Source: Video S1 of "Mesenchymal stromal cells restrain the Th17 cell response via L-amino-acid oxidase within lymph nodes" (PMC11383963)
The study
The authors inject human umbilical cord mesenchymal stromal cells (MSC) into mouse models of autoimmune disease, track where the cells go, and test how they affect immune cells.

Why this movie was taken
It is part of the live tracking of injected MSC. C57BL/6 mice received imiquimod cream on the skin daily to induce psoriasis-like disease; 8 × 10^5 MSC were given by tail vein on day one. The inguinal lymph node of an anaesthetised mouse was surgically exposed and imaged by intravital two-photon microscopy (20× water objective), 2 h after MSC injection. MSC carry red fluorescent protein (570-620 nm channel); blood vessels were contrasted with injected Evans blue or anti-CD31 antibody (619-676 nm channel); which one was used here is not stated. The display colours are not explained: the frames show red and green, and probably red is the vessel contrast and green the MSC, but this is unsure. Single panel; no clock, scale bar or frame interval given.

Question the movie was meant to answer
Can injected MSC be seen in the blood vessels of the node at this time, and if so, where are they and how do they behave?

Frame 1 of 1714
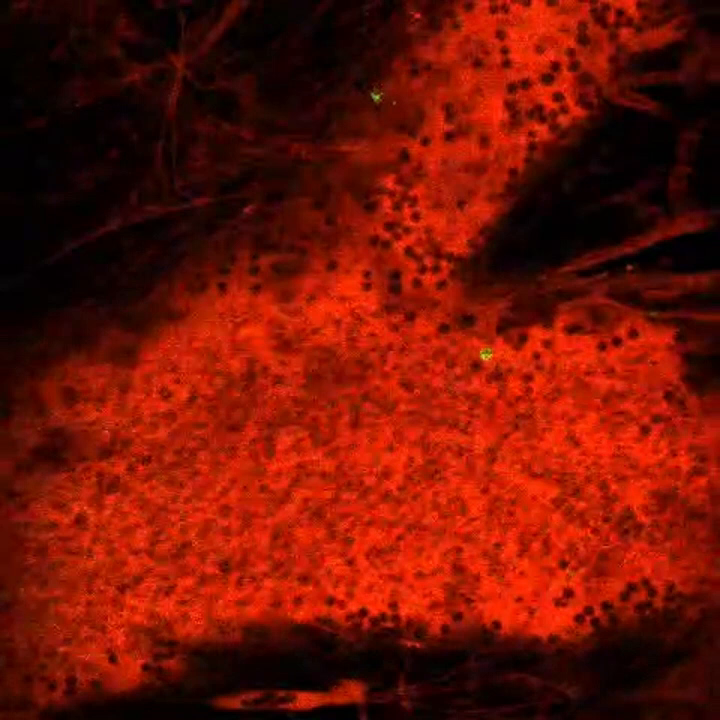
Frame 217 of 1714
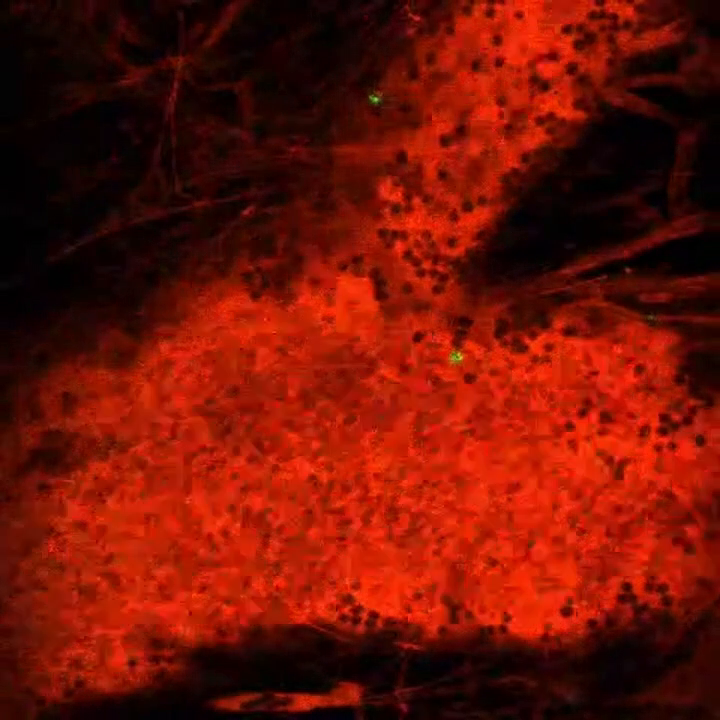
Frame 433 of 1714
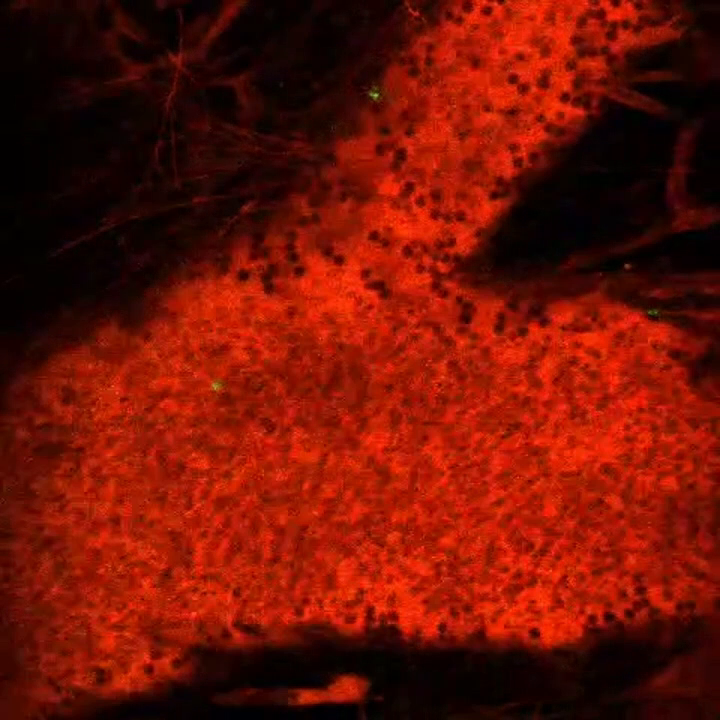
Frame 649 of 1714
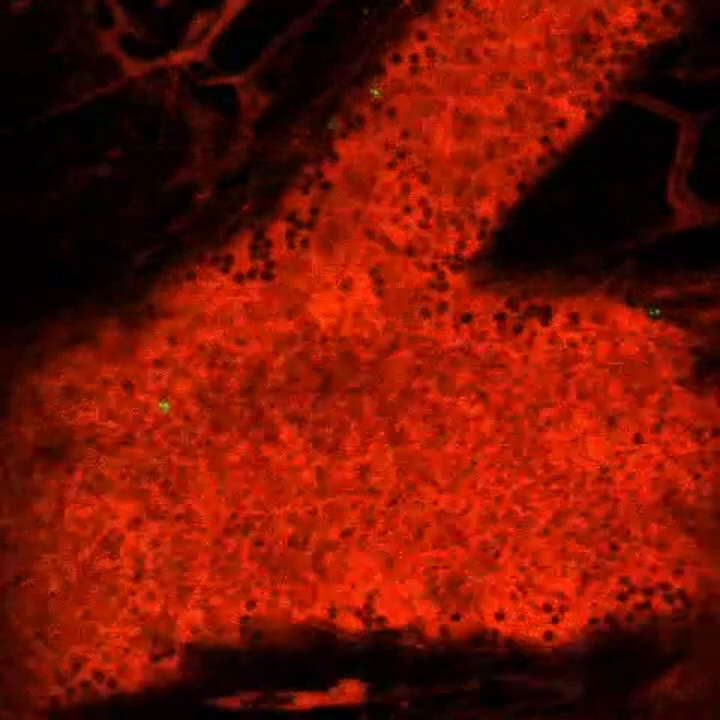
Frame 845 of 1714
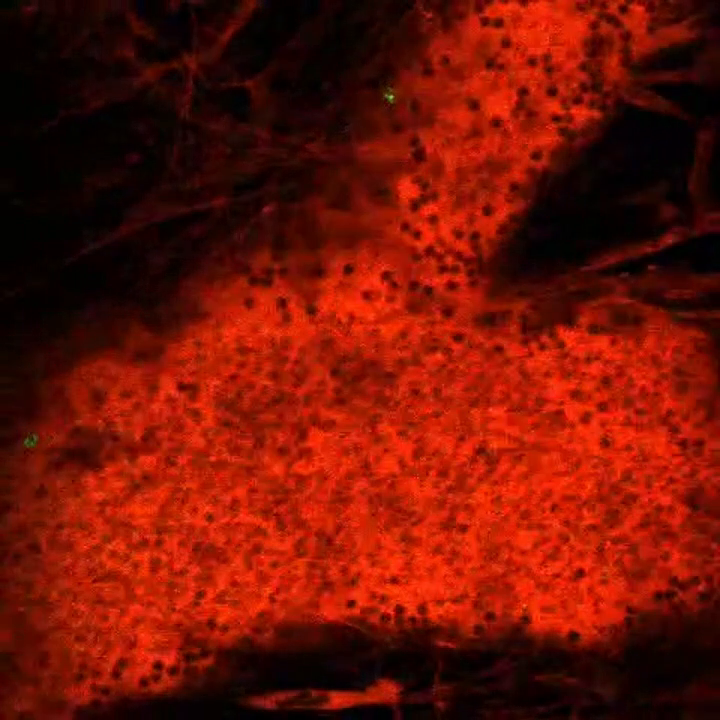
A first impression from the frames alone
A leukocyte-sized, rounded, speckled body makes stop-and-go progress without spreading. Frames: the body stays about as large as the dark leukocytes, looks compact and granular (1, 217, 1318, 1660), never visibly spreads, and always moves the same way with creeps, bursts and holds. Established: cultured MSC are usually larger than leukocytes and tend to lodge in the lung after intravenous injection. Inference: it may be a small MSC, a fragment, or a host monocyte or neutrophil carrying MSC material and rolling with the host cell's own adhesion machinery. The last would change the meaning of 'MSC in the node'. The granularity may partly be image noise.

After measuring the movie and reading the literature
Rolling "stem cell" is only leukocyte-sized
The one moving glowing body in this film, shown as an injected human stem cell in a vessel, is only about as big as the mouse white cells beside it and creeps, pauses and jumps downstream as if rolling; whether it is a small donor cell, a fragment or a mouse cell carrying donor material was not tested and cannot be told from the film.

What would settle the question was not tested and cannot be here: no host marker, human marker, nucleus or mouse without MSC is shown. All that follows concerns 1 body in 1 movie.

Cultured umbilical cord MSC are about 19-20 µm across in suspension, and after intravenous injection most lodge in the lung. The movie is presented as MSC inside a vessel of the inguinal node, and the paper's scheme draws such cells large and branched. The first reader noticed that the body looks no bigger than a leukocyte and moves like one.

The measurements confirm this. Dark cells, presumably leukocytes, exclude the vessel dye and serve as a ruler: median width 9.5 px against 10.7 px for the green body. A fifth of dark-cell detections are as wide; none is twice the median. The body's own hole in the dye is 8.6 px. It does not enlarge. If the dark cells are ordinary leukocytes, it is about 8-10 µm; that conversion is inference.

Its travel is one-way and irregular: mostly creeping, nearly halted for a fifth of the time, with bursts making 60% of the path. Dark neighbours stay in place while it runs off, and a fixed green body shows the stage is not responsible. After frame 1140 the track is sparse.

The speckle is partly real. At equal time lag and focus, its pattern is better kept while the body sits than after 5-20 px of travel (0.56 against 0.39 or 0.27). That suits a rolling, turning cell, but the interval reaches down to 0.05 and background could contribute.

Who is it? A host monocyte or neutrophil carrying MSC material leads narrowly, at about a third. Monocytes rolled where MSC did not, human monocytes ingest plasma-exposed MSC within two hours in vitro, and granulocytes with MSC debris were filmed in marrow. Against it, label fills the body rather than a few granules, which suits a small intact MSC almost as well. A host cell with autofluorescence or dye bleed-through survives too: the detection bands touch, and the fixed green body, smaller than a leukocyte, has the same colour.

The paper counts such bodies as MSC and reports no size, motion or myeloid marker in what I read. The concern that label outside the lung marks debris or phagocytes is over ten years old. This is a quantified caution about one cell, a new case of a known kind.

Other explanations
1. Small intact MSC that slipped through the lung, about 30%. For: smaller cord MSC (12-13 µm after 3D culture) pass the lung better; label filling the whole body. Against: still smaller than 12 µm unless the dark cells are larger than assumed; 3D culture not mentioned in the passages read.
2. Host leukocyte with autofluorescence or Evans blue bleed-through and no MSC material, about 18%. For: detection bands are adjacent (570-620 and 619-676 nm); the fixed green body has the same red-to-green ratio (mean RGB 102/102/35 against 132/132/24) yet is smaller than a leukocyte; no mouse without MSC is shown. Against: the dark cells show no such green; normal mice given MSC show few bodies, though they are not inflamed.
3. MSC fragment or apoptotic body, about 12%. For: size, granularity; vesicle shedding seen in lung, though only about 1 µm. Against: rounded, whole-cell size, long adhesion.
4. Typical large MSC cut off-centre, about 5%.
5. Stage drift, breathing or tracking artefact, about 2%: fixed body and tissue are the reference and neighbours stay while it bursts.

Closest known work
Nearest, PMC3625565 (opened, keyword passages): intravital two-photon of human MSC in mouse marrow; says label outside the lung may be phagocytes with debris, and films granulocytes taking up MSC pieces and migrating. Same concern and method; it has a host reporter, which this movie lacks. Left as new: only the measured size and stop-and-go rolling-like motion of one labelled body in a large vessel by a node.
PMC3458305 (opened, passages): viable DsRed-MSC only in lung; label elsewhere likely debris or phagocytosed MSC. No live tracking; mouse MSC.
PMC7933415 (opened, passages): MSC do not roll in vitro, monocytes do; MSC lodge in lung; human MSC 20-50 µm. Different vascular bed. It also cites one report of MSC rolling in vitro, so MSC rolling is not excluded.
PMC6763726 (opened, passages): monocytes ingest plasma-exposed MSC in 2 h in vitro.
PMC11606219 (opened, passages): cord MSC size and lung passage.
PMC9699424 (not opened, abstract): MSC trapped in lung, dying within 24 h.

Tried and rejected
Speckle as pure imaging noise: rejected. My first, less strict correlation had a null of 0.61 and was uninformative; the fixed body keeps its pattern far better (0.89-0.95), so part of the moving body's change may be noise or background. Travel of 50-500 px at lag 4-9 gave 0.33, higher than 0.16 at 20-50 px, so the fall with distance is not smooth. Still-pair evidence comes from few blocks (7-9), and the interval's lower end is only 0.05. General flow surge: not supported. Stage or breathing motion: rejected. Label as small granules inside a larger dark cell: not seen, which counts against the host-carrier reading. First tracker lost the body in the frame 319-370 burst; fixed in a check. Speeds and micrometres cannot be given.

